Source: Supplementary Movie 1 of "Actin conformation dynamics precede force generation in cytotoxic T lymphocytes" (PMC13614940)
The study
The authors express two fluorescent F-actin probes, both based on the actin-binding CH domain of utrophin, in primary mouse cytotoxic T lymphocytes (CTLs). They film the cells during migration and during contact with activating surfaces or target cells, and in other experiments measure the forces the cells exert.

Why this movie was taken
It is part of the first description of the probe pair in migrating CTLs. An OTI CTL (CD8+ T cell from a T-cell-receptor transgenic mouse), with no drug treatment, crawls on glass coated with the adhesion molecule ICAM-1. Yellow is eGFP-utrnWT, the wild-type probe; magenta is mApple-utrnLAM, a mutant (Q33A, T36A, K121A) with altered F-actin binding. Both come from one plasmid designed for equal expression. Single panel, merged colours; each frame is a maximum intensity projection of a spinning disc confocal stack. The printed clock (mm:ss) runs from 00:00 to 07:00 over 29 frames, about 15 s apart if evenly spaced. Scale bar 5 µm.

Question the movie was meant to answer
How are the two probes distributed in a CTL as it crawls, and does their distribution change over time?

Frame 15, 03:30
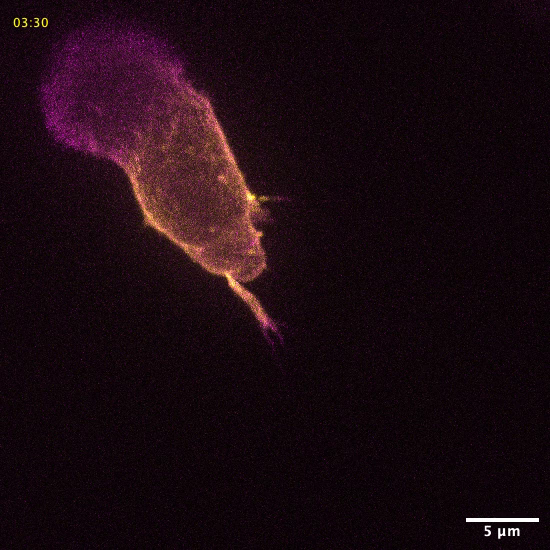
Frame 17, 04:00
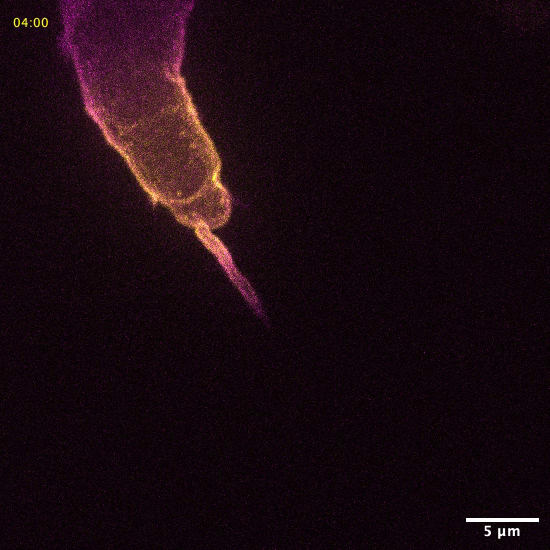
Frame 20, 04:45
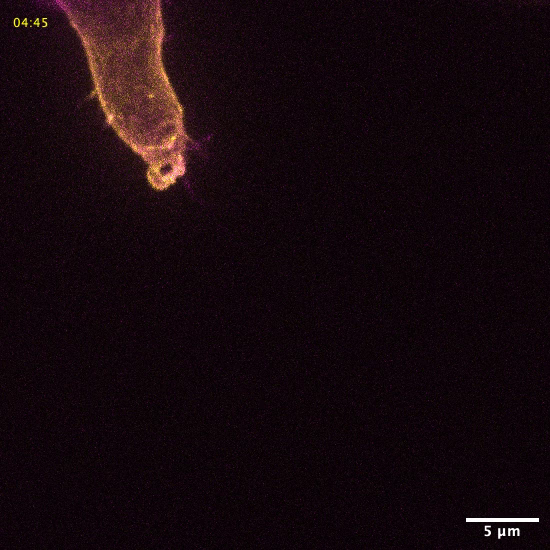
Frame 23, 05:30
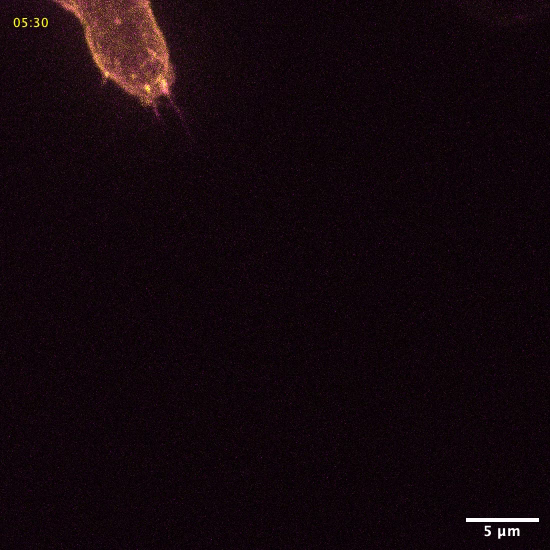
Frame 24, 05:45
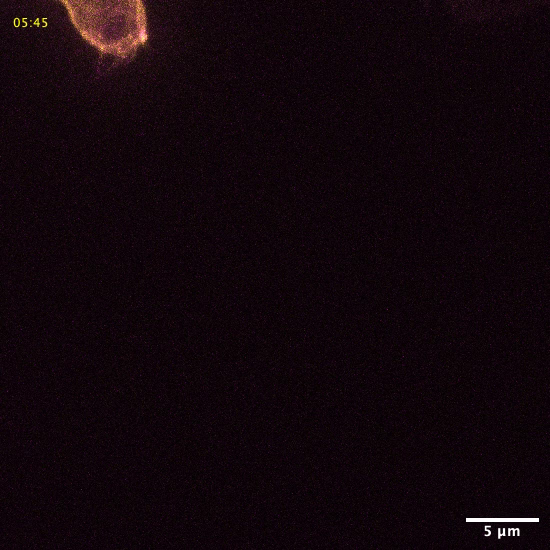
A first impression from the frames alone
A released tether collapses into a loop, then a nearly pure utrnWT bead, while utrnLAM is lost from it. Seen: a tether about 8.5 µm long, utrnLAM-rich in its distal half, buckles at 04:30, is a loop with a dark hole at 04:45, a compact mass at 05:00 and a bead about 1 µm across at 05:15. The probe identity inverts: utrnWT grows more intense while utrnLAM dims, although piling up membrane and actin should brighten both. Established: both probes share the utrophin actin-binding domain, so a ratio change implies changed filament state, occupancy or accessibility rather than actin amount alone. Inference: packing, bundling, internal myosin strain or a different set of bound proteins turns utrnLAM-favouring actin into utrnWT-favouring actin within about 30 s, with the external stretch apparently gone. This separates compaction from tether tension better than any other moment in the movie.

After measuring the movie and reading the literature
Actin label switches where T cell edges stall
In four of five filmed killer T cells, places where the cell edge withdrew, and in most of those cells also places where it merely stopped advancing, went from favouring one of two related actin markers to favouring the other within about 30 seconds; a collapsing tail thread in one cell is a single, mixed example of this.

The tether-to-bead event is real but single: one event in one cell, and none in the four other movies opened. The tether is about 8 um long at 04:30, loops at 04:45, piles up at 05:00 and is a 1 um bead at 05:15. Its LAM/WT falls from 0.95 to 0.41 in 45 s while the nearby body goes from 0.76 to 0.68.

Two parts of the claim fail. Summed WT does not grow; it is flat, then falls from 138k to 44k, while LAM falls from 130k to 18k. Only local WT brightness rises. And the bead is not nearly pure, since its LAM is about that of the cell body. Other WT-rich spots come close to it.

For this bead an ordinary account remains open: the LAM-rich tip folds back, is resorbed first, and leaves the WT-rich base. The bead core, 0.25-0.28, is below any earlier segment measured, which speaks against this being all.

The first reader argued that compaction causes the switch. I tested this by following edges for 30 s in all five movies. Edge that was LAM-rich and then withdrew dropped to 0.26-0.51 of its LAM/WT in four of five cells, while advancing LAM-rich edge stayed at 0.90-1.12 in all five. But LAM-rich edge that merely halted also dropped, to 0.55-0.58 in three cells and 0.74 in a fourth. So compaction is not required. The blebbistatin-treated cell shows the shift too, so strong myosin dependence is not supported. The CK666 cell goes against the pattern in this test (1.23, 11 points), although its rear knob shifts slowly from 1.19 to 0.43 over 100 s. The clearest case is the SMIFH2 lobe, 6.85 to 0.48 in 60 s, beside a steady tail.

What is seen is a change in probe ratio at withdrawing and halted edges. Whether the same actin is converted, or front actin is replaced by rear cortex, is untested; nearest-edge matching mixes the two, and points within a cell are not independent. Cause is untested: no forces, membrane marker, total actin or swapped fluorophores. The authors' suggested code, LAM compressed and WT tensed, does not simply predict a slack tether turning WT, but this cannot refute it.

The nearest result is in the source itself: the same direction of change at the synapse over minutes, and a static front-rear bias. Harris 2020 gives the probes and their roughly 1 s dwell times. What is left as new is the change at stalled and withdrawing edges. Main figures could not be viewed; Supplementary Figs 1 and 3 were. I rate it a new case of a known kind, of moderate interest.

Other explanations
1. Segregation (about 35% as main cause for this bead): the LAM-rich distal part folds back and is resorbed, leaving the WT-rich base. For: right arm of the loop 0.84-0.97 and touching the cell, left arm 0.48; both sums fall. Against: bead core 0.25-0.28 is below every earlier segment measured, and LAM in the bright mass is 111 at frame 21 but 50-56 in the bead. The in-place M5 lobe (Y 11 to 69, M 73 to 33) is not explained by it.
2. Position rather than conversion (about 30% for the edge result): front moves away and rear cortex takes its place. For: nearest-edge matching, known front-rear bias. Against: halted edges shift too (3 of 5 cells clearly) and the M4 knob changes while still a knob.
3. Maximum projection or focus: each channel takes its own maximum, so stacked LAM should not vanish; about 3%.
4. Channel lag: registration <=0.75 px, bead persists 15 s; <3%.
5. Bleaching, scaling, clipping: controls nearly flat; clipping lowers WT and hides part of the change; <3%.
6. Fluorophore effect (mApple pH or quenching, crowding): not testable here; about 10% as a contributor to the bead, less for large lobes.
7. Release of external tension as direct cause: no force data; about 10%. Halted edges shifting without collapse counts against it being required.
8. Compaction or bundling as the cause (first reader): possible for the bead, about 15%; not required, since halted edges also shift.

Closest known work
Nearest: PMC13614940 (source, opened). Same probes and same direction of change, LAM then WT, at the synapse over 100-300 s, and a static front-rear bias. Left as new: the same direction at withdrawing or halted edges of migrating cells within 30-60 s, and the single tether-to-bead event.
PMC7688639 (Harris 2020, passages opened): made utrnLAM, front-enriched in neutrophil-like cells; both probes have similar dwell times (1.1 and 1.3 s); cofilin lengthens, HMM and drebrin shorten both. No retraction-linked switch in the passages read; its movies were not seen.
PMC6449030 (abstract only): Dictyostelium talin actin-binding domains sort to front or rear actin.
PMC13233326 and PMC11343212 (abstracts only): myosin force alters F-actin structure and alpha-catenin binding; plausibility only.

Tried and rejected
Compaction as the required cause: weakened by halted edges. Myosin dependence: my earlier view that the pNB movie held no test was wrong; its withdrawing LAM-rich edge shifts to 0.43 (56 points). All-cells claim: rejected, M4 edge test 1.23 and halted 0.97. Bleaching and display drift: rejected. Misregistration: rejected. Bead uniquely WT-pure: rejected. Monotonic change in the main lower lobe: not so, frame 9 rebounds to 1.11 after 0.77 and frames 10-11 are 0.75 and 0.79, with LAM-rich fibres entering the mask as a likely reason. Thin side fibres near the bead stay LAM-rich in frames 20-22 (about 1.7-2.0; one reading 1.0 in frame 19); whether they are still anchored was not tested. In the M5 lobe the ratio rises again to 0.73-0.75 after 70-80 s. Raw-pixel colour fit was replaced by the smoothed fit.

